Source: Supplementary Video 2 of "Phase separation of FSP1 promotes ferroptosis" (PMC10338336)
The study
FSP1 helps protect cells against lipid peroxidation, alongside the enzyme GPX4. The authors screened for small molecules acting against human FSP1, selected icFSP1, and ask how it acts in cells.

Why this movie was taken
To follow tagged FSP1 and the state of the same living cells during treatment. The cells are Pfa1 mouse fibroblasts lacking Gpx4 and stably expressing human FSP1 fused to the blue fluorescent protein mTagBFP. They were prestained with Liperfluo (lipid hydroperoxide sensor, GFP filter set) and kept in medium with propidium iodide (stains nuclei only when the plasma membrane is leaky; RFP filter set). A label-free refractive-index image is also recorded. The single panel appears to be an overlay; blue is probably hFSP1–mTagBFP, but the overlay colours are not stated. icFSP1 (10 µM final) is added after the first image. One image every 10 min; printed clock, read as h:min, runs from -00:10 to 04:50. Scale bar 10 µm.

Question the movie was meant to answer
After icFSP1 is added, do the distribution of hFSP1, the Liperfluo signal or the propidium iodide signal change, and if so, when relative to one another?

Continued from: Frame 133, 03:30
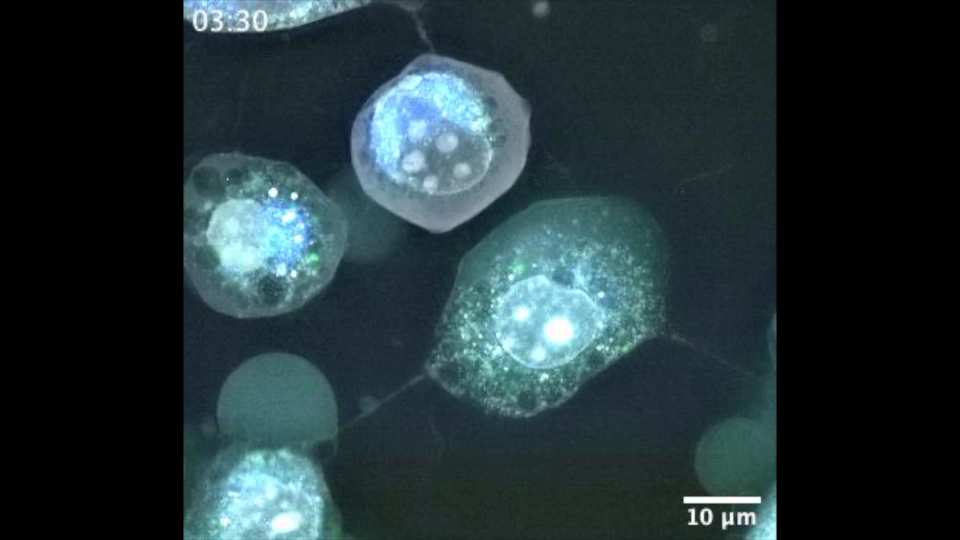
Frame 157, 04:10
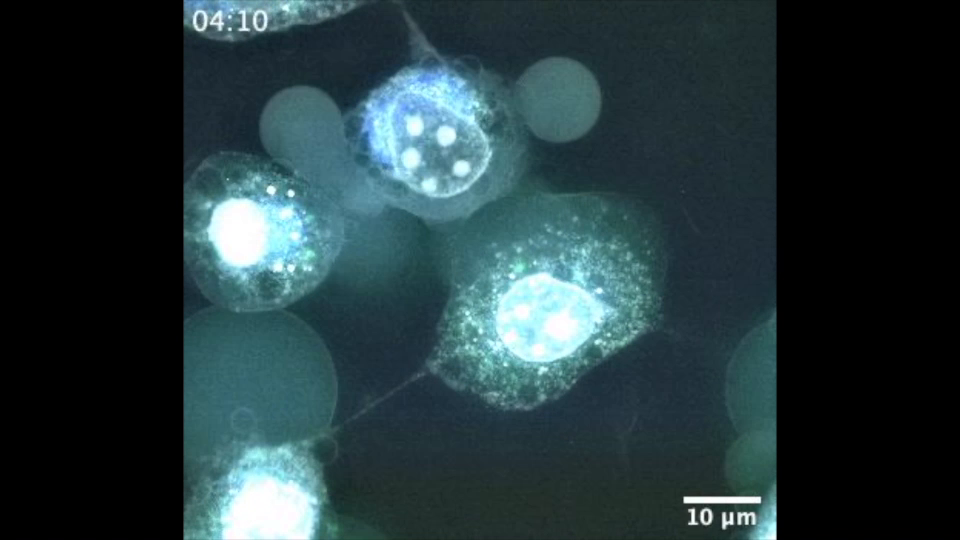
Plasma-membrane failure now becomes clear in three cells. The edge and lower nuclei brighten at each time point until they are almost uniformly intense, while the central nucleus brightens mainly by 03:40 and its nucleoplasm then catches up with its nucleoli. This sustained, nucleus-confined build-up fits propidium iodide binding nucleic acids and weakens the earlier alternative of Liperfluo spill-over, since the cytoplasm does not brighten to match. The lower cell's balloon swells from 16 to about 21 µm by 03:40, then nearly levels off at 22–23 µm, as expected if leakage dissipates the osmotic drive.

The upper cell repeats the sequence later. Its rim draws in unevenly at 03:40 as vacuoles appear around the nucleus, then two balloons emerge by 03:50 and grow, one from about 6 to 11 µm. Its cytoplasm pales, and both rim and balloons gain a Liperfluo-like tint after ballooning begins. Water is probably entering while oxidised lipid or dye spreads. Its nucleoli brighten at each time point from 03:50 and its nucleoplasm turns slightly upward at 04:10 while the rim keeps fading. This may be the first propidium iodide binding RNA and DNA, though density or focus could explain so small a change.

FSP1 still caps its nucleus, though more dimly and diffusely; dilution, partial dispersal or focus could explain this.

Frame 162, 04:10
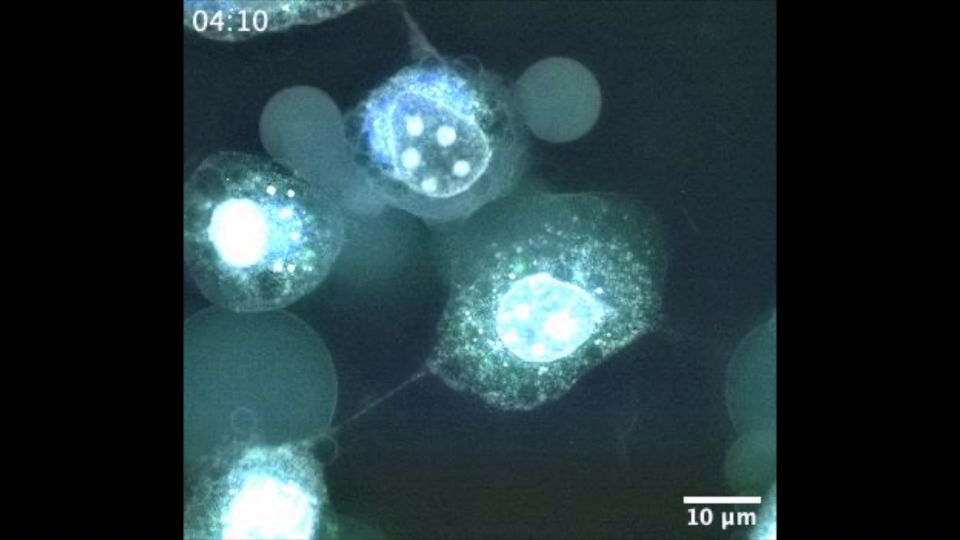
The system did not visibly change: both frames carry the same 04:10 clock and show the same cell state, so no further biological time has been sampled and the upper cell's still dim nucleoplasm does not show prolonged dye exclusion.

At this one moment, the upper cell's remaining FSP1 stays mostly around the nucleus, while its balloons hold smooth, organelle-free fluid with little FSP1 signal. Most FSP1 is therefore probably still held in condensates or on membranes rather than freely soluble. A faint FSP1-like tint in the balloon's neck and the rim could be a dispersed fraction, or out-of-focus light.

The edge cell's nucleus is only about 7–8 µm across, against roughly 13 µm for the central one. Its stronger propidium iodide signal may thus partly reflect compacted or rounded chromatin, so nuclear brightness alone does not rank how leaky these membranes are.

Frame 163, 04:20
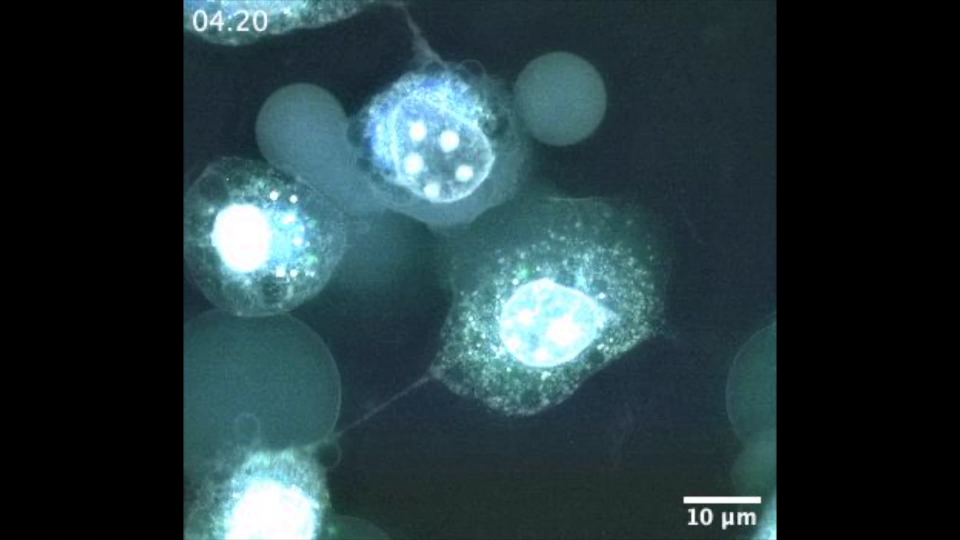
The upper cell is still taking on water, while the cells that already admit propidium iodide have largely stopped changing shape. Its two balloons widen from about 11 to 12 µm, roughly a quarter in volume, and the neck of one broadens as more fluid cytoplasm fills it. Its nucleoplasm now brightens while the surrounding rim does not, so propidium iodide is probably entering, about 20–30 min after its balloons appeared. Swelling thus continues as the leak begins: the membrane probably passes ions and water well before much dye accumulates, and retained large solutes would keep drawing water in. By contrast, the lower cell's large balloon keeps its size of about 23 µm, as expected if leakage has dissipated that osmotic drive.

FSP1 around the upper nucleus dims and looks grainier, while the neck and adjoining balloon take on a slightly stronger FSP1-like tint. Some FSP1 may therefore be dispersing into the fluid cytoplasm, although out-of-focus light remains possible. The edge, central and lower nuclei remain bright, with no reversal of dye entry.

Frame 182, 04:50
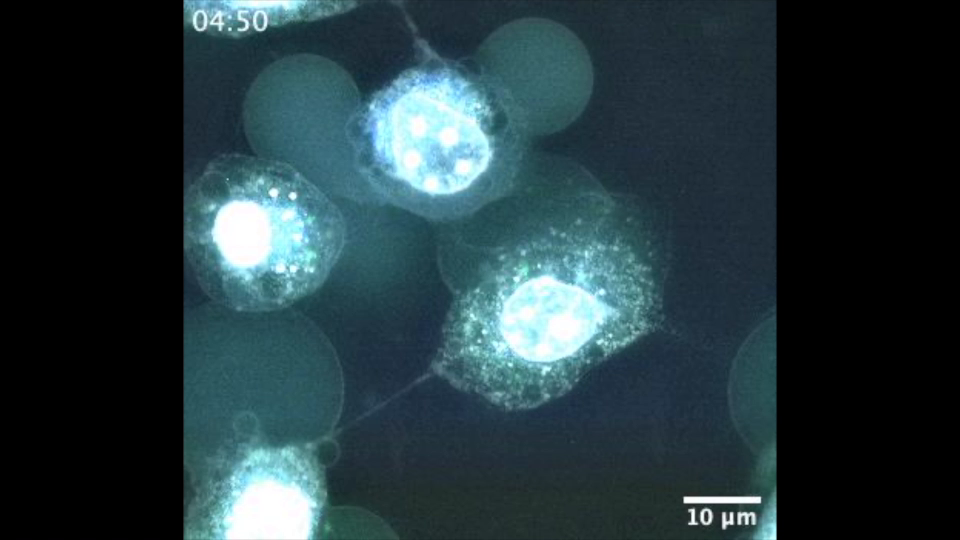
The upper cell's plasma membrane now clearly admits propidium iodide too. Its nucleoplasm, faintly brighter by 04:20, gains more at each time point to 04:50, filling in around the nucleoli as its cytoplasmic rim fades. Dye entry became recognisable about 20–30 min after its first balloons and strong only after 50–60 min, slower than in the other cells, where it came within about 10 min.

Its balloons widen from about 12 to 16 µm, roughly doubling in volume, so early leakage does not stop swelling. They also lose refractive index and part of their FSP1-like tint, leaving mainly a Liperfluo-like one. Water probably dilutes their contents, perhaps with some protein escape. FSP1 still caps the nucleus, so a substantial fraction remains held there.

The central cell, already stained, lifts thin, pale membrane blisters from its margin, so its membrane goes on detaching after the barrier has failed.

Across the movie, FSP1 condenses within minutes as Liperfluo begins a slow rise; Liperfluo jumps about three hours later, together with ballooning and the first propidium iodide entry. This order fits lost FSP1 protection leading to ferroptosis, but cannot prove that condensation causes it.

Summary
These fibroblasts lack Gpx4, so human FSP1 probably carries much of their defence against lipid peroxidation. Before icFSP1, FSP1 formed a diffuse perinuclear haze, and cells were spread with dark nuclei. By 00:10 FSP1 was gathering into patches, and by 00:30–01:10 into dense bodies, too fast for new synthesis to be the likely cause. A faint diffuse Liperfluo rise began over the same first minutes and continued slowly for three hours, first around the nucleus. Cells stayed spread until about 01:40, then retracted; vacuoles appeared at 02:00–02:20, spread shape collapsed by 02:50 and blebbing began at 03:00. At 03:20 large balloons formed, Liperfluo jumped and spread across the central cell, and the edge and central nuclei first brightened, probably with propidium iodide. The lower nucleus followed clearly at 03:30, and the upper one faintly by 04:10–04:20 and strongly by 04:40–04:50. The long delay probably reflects slow build-up of peroxides against remaining antioxidants. The sequence fits ferroptosis, in which failing protection lets oxidised membranes lose barrier function.

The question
All three probably change. FSP1 condenses (00:00–01:10). Liperfluo rises slowly from about 00:10 and jumps at 03:20. Propidium iodide enters last (03:20–03:30 in three cells, 04:10–04:50 in the upper one). The lead of FSP1 redistribution over death is unambiguous. The lead of early Liperfluo over dye entry is also good in the central cell, where the signal rose while refractive index stayed level to 00:40, so crowding cannot explain it; light exposure or focus could contribute. Whether FSP1 or Liperfluo moves first is not resolved, and the Liperfluo jump, ballooning and first dye entry coincide within 10 min. The overlay colours are unstated. There is no vehicle or ferroptosis-inhibitor control. The companion movies of Gpx4 wild-type cells, with FSP1–EGFP and 2.5 µM icFSP1, show similar condensation without evident death for 4–8 h in the cells followed, so condensation alone does not appear lethal when GPX4 is present. That fits loss of backup protection, but the movie shows order, not cause.

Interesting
1. The upper cell ballooned from 03:50, but its nucleus stained recognisably only 20–30 min later and strongly after 50–60 min, whereas other cells stained within about 10 min. In other work, ferroptotic pores of about 2.5 nm radius should pass propidium iodide, and only large PEGs delayed death [PMC8167089], so swelling may begin through smaller ion leaks, or dye may accumulate slowly. The delay is fairly certain in this cell; the mechanism is a guess. Test with dyes of graded size and PEGs.

2. The FSP1 bodies seemed to merge but stayed elongated and capped the nucleus. They may be viscous or membrane-attached, and may harden with age: in the companion photobleaching movies, bodies regained about three quarters of their peak signal after 120 min of icFSP1 but almost none after 240 min. In another companion movie they dissolved within 40 min of wash-out. Confidence is moderate, because dose, tag and Gpx4 status differ. Test with FRAP at several ages in these Gpx4-deficient cells, and correlative electron microscopy.

3. The weakly FSP1-expressing central cell lost cytoplasmic density first, by 03:10, and showed the largest early Liperfluo rise after correction for FSP1 signal, while the strongly expressing upper cell stained last. FSP1 level may set the time to death, perhaps through activity remaining despite condensation. Confidence is low, with so few cells, and the edge cell also failed early despite abundant FSP1. Test by tracking many cells, relating initial mTagBFP to death time, with an inactive FSP1 control.

